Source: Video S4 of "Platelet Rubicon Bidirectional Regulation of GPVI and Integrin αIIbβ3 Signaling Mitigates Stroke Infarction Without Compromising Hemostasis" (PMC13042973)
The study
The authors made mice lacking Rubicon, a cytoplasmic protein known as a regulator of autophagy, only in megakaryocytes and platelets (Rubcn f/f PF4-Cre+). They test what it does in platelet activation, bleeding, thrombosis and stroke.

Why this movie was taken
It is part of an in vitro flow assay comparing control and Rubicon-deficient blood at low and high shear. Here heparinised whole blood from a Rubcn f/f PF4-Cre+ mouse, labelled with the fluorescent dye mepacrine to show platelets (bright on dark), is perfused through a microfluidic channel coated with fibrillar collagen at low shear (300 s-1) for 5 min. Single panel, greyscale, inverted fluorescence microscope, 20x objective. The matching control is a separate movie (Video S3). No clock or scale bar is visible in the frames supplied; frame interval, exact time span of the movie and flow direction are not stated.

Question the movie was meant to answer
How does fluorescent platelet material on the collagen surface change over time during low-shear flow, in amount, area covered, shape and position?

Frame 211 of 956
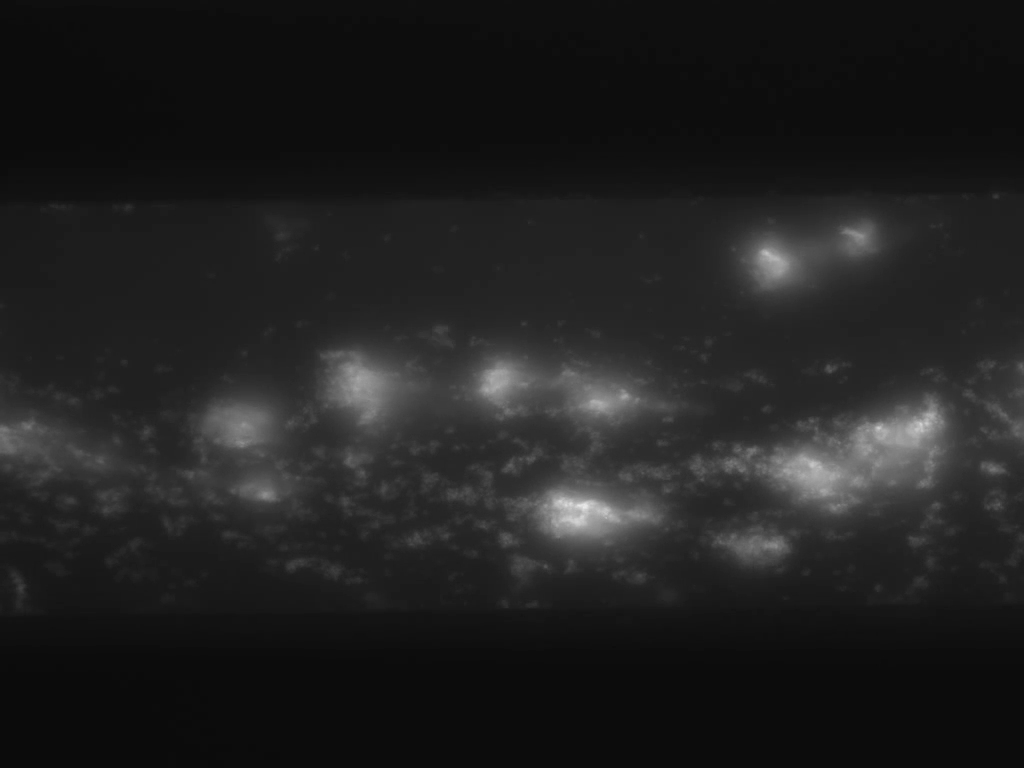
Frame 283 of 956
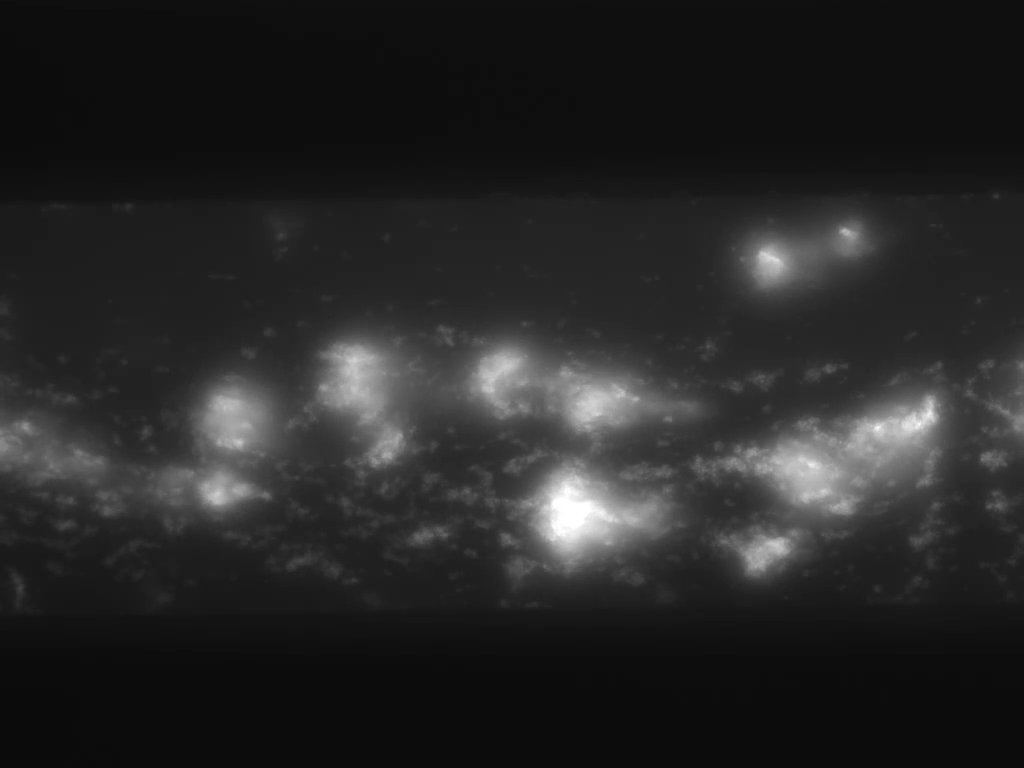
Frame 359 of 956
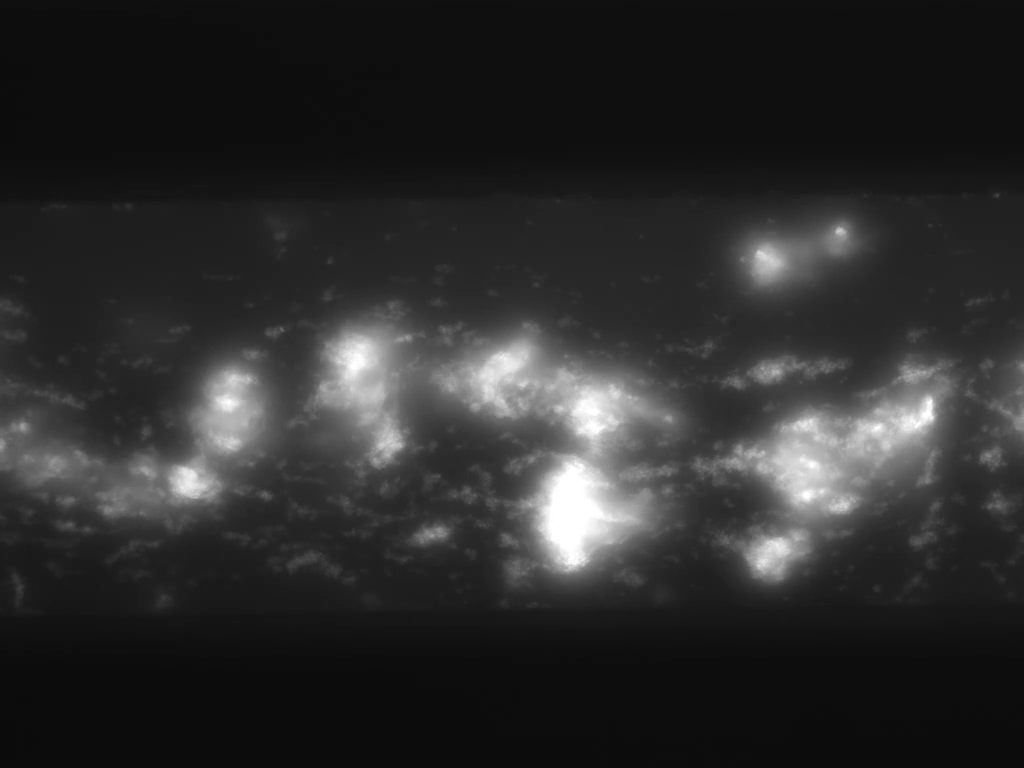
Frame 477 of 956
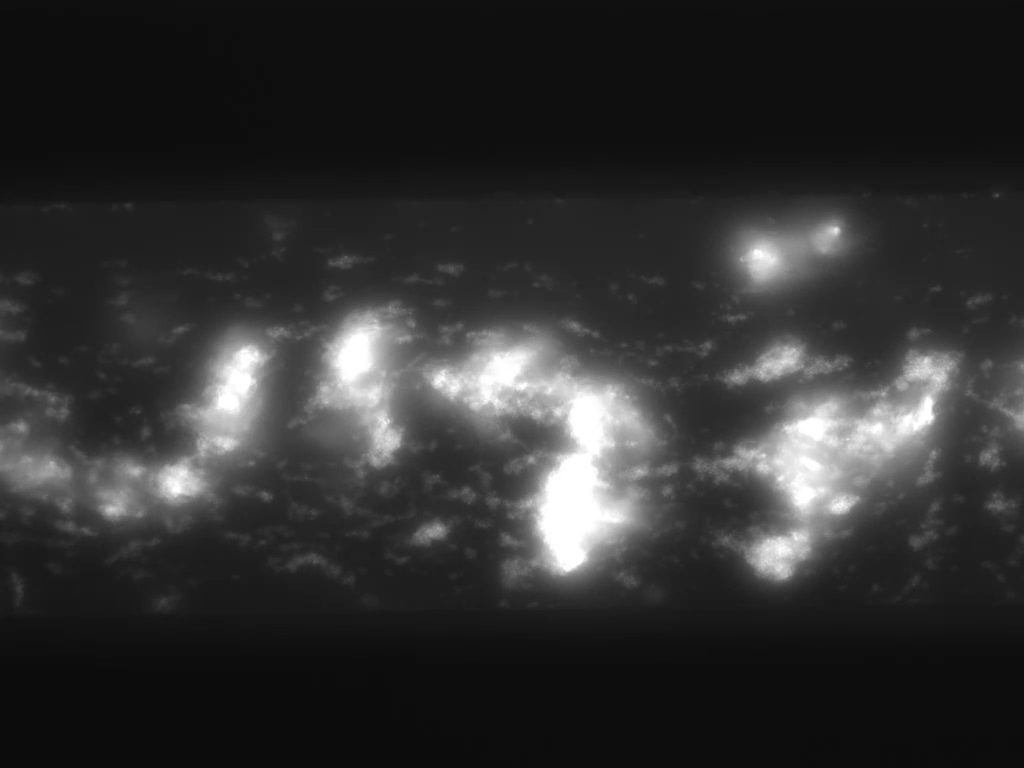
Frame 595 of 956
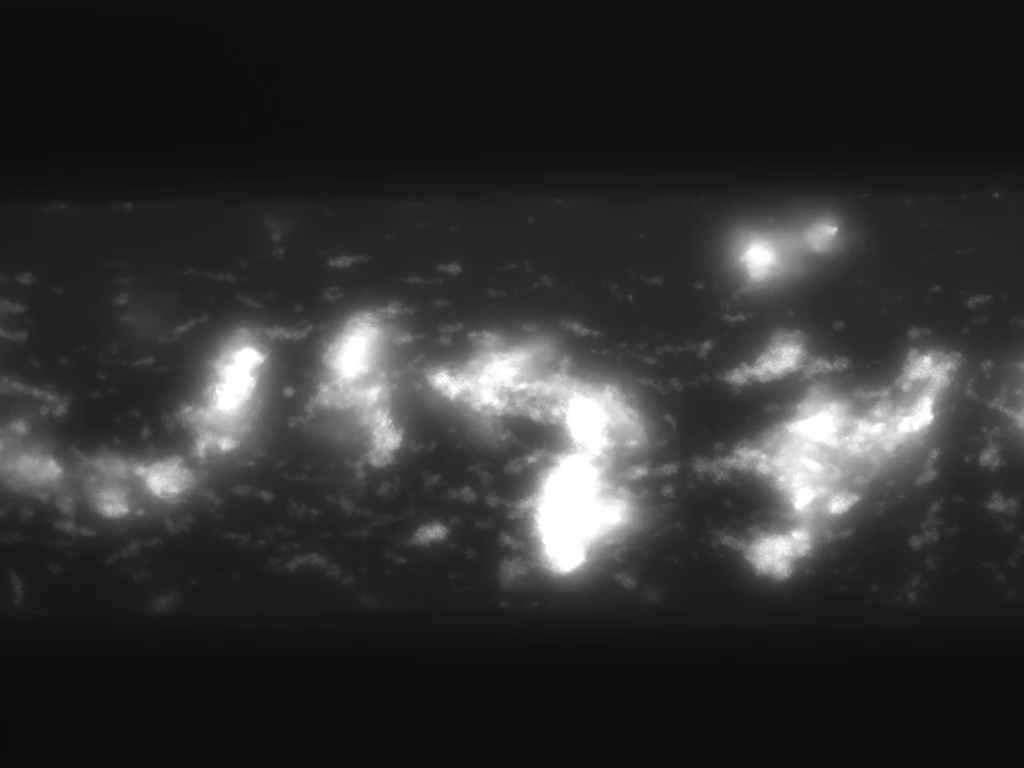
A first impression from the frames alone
A platelet clump's bright centre moves steadily against the flow while nearby platelets stay put. Seen: the clump's bright centre moves progressively away from the tail side across frames 211, 283, 359, 477 and later, ending roughly a quarter of the channel width upstream, while its older edge fades and nearby thrombi and specks hold position. Notes 4, 9 and 11 place the tail side downstream, from the slipped patch and passing round cells, so the net motion opposes drag. Inference: platelets may be gained at the upstream face while signal is lost behind (a treadmill), contraction may pull the clump toward an upstream anchor, or separate foci may brighten in sequence. Rounding and dimming from about frame 595 make simple upstream addition incomplete. The background does not describe upstream migration of thrombi.

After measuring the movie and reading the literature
A platelet clump is pulled against the flow
In one movie of flowing mouse blood, one platelet clump moves tens of micrometres upstream over collagen while the platelets beneath it stay put, perhaps reeled in by contracting platelet material, a behaviour already described for other platelet clumps.

When blood runs over collagen, platelets stick, pile up and are pushed downstream. In this movie one clump does the opposite. Between frames 199 and 949 its bright centre moves about 134 pixels upstream, roughly a third of the channel width. The move is quick at first, about half a pixel per frame, and slows after frame ~325. Flow direction is secure: the paper's figure carries a left-to-right arrow, and a bright dot passing the clump moves right.

The first reader asked whether grains move or only the intensity. Both happen. Patches of fine texture reappear shifted upstream with a far better match than at the unshifted place, while specks nearby do not shift. Three grains followed from frame 283 travel 67, 63 and 38 pixels, while the peak travels 86. So material moves, and fresh or reshaped material adds to it. Platelets on the surface under the old tail stay put. Three corrections: the first twenty pixels are partly a change of which object is brightest; the clump does not fade for good; and the weaker version claimed at the arch's upstream tip was not found.

The cause is untested. The likeliest is contraction along a strand held upstream. Faint signal lies between the clump and the left-edge thrombus, and a fainter body ahead of the clump travels with it. At a second site, a blurred streamer behind the arch stretches downstream and then draws back. But halos could explain the faint signal, passive recoil would look the same, and the paper reports delayed static clot retraction in these platelets.

The motion did not clearly repeat in either of the two other movies opened. The wild-type low-shear movie had 0 upstream patches of 67 moving, but it has few large thrombi and there is one field per genotype. In the high-shear movie, matches were unreliable. Nothing can be said about Rubicon.

The paper prints these frames in Fig 2G but measures only covered area and does not mention the motion. The behaviour itself is known: a 2020 study reports aggregates seemingly joined by strings that shrink and move upstream, and cites earlier work on contraction against flow without fibrin. What is left as new is the setting, low shear with mouse platelets, and an early speed of ~1 µm/s against 4-8 µm/min reported. That speed rests on one clump and a scale I estimated from the figure.

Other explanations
Treadmilling (gain upstream, loss behind) as the main cause: about 18%. For: signal triples between 211 and 477, texture turns over in the fast phase, and grains lag the peak (38-67 vs 86 px). Against: the best grain shifts, about 0.5 px/frame, nearly match the peak's speed. It very probably contributes.

Passive recoil or unfolding of a VWF or collagen strand: about 10%. It would look the same; slow creep to frame 949 weakly favours active shortening.

Fixed foci brightening in turn: about 5% as the main cause. True for the first ~20 px, where the peak sits on a fixed speck; later, shifted matches beat unshifted ones and the kymograph shows slanting lines.

Stage drift, focus, repeated frames or flow reversal: about 2% together. Specks stay put, no repeated frames were found, and the passing dot moves downstream.

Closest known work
Nearest opened: PMC7596481 (van Rooij 2020; passages read). Same: aggregates in heparinised blood over collagen, seemingly joined by long strings, shrink as a network and 'the aggregates move upstream' (its Fig 4f). Differs: porcine blood, stenosis above 3000 s-1, 4-8 µm/min clot shrinkage. It cites Auger & Watson 2008 (not opened): fibrin-independent contraction against the direction of flow at 1000 s-1, involving Src kinases and actin; and Ono 2008 (not opened): thrombin- and fibrin-independent contraction at 1800 s-1.
PMC9192180 (passages read): contraction of clots on collagen after flow stops.
PMC6499828 (passages read): clot force under shear; no upstream movement in what I read.
PMC10877441 (passages read): myosin inhibition lowers traction; no upstream movement in what I read.
Left as new: only the setting (300 s-1, mouse, Rubicon-deficient) and a fast early speed, from one clump.

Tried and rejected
Stage drift: rejected. Repeated frames: none. Long-lag texture matching in the fast phase failed, so whole-path grain tracking rests on chained short steps, which can slip onto new material; I ran no simulated treadmill as a control. Peak-following over all thrombi jumped between peaks and was used only for single named peaks. S5 upstream matches were not trusted. Genotype comparison rejected: one field per genotype. Checks returned nothing and were rerun (11/14 and 38).

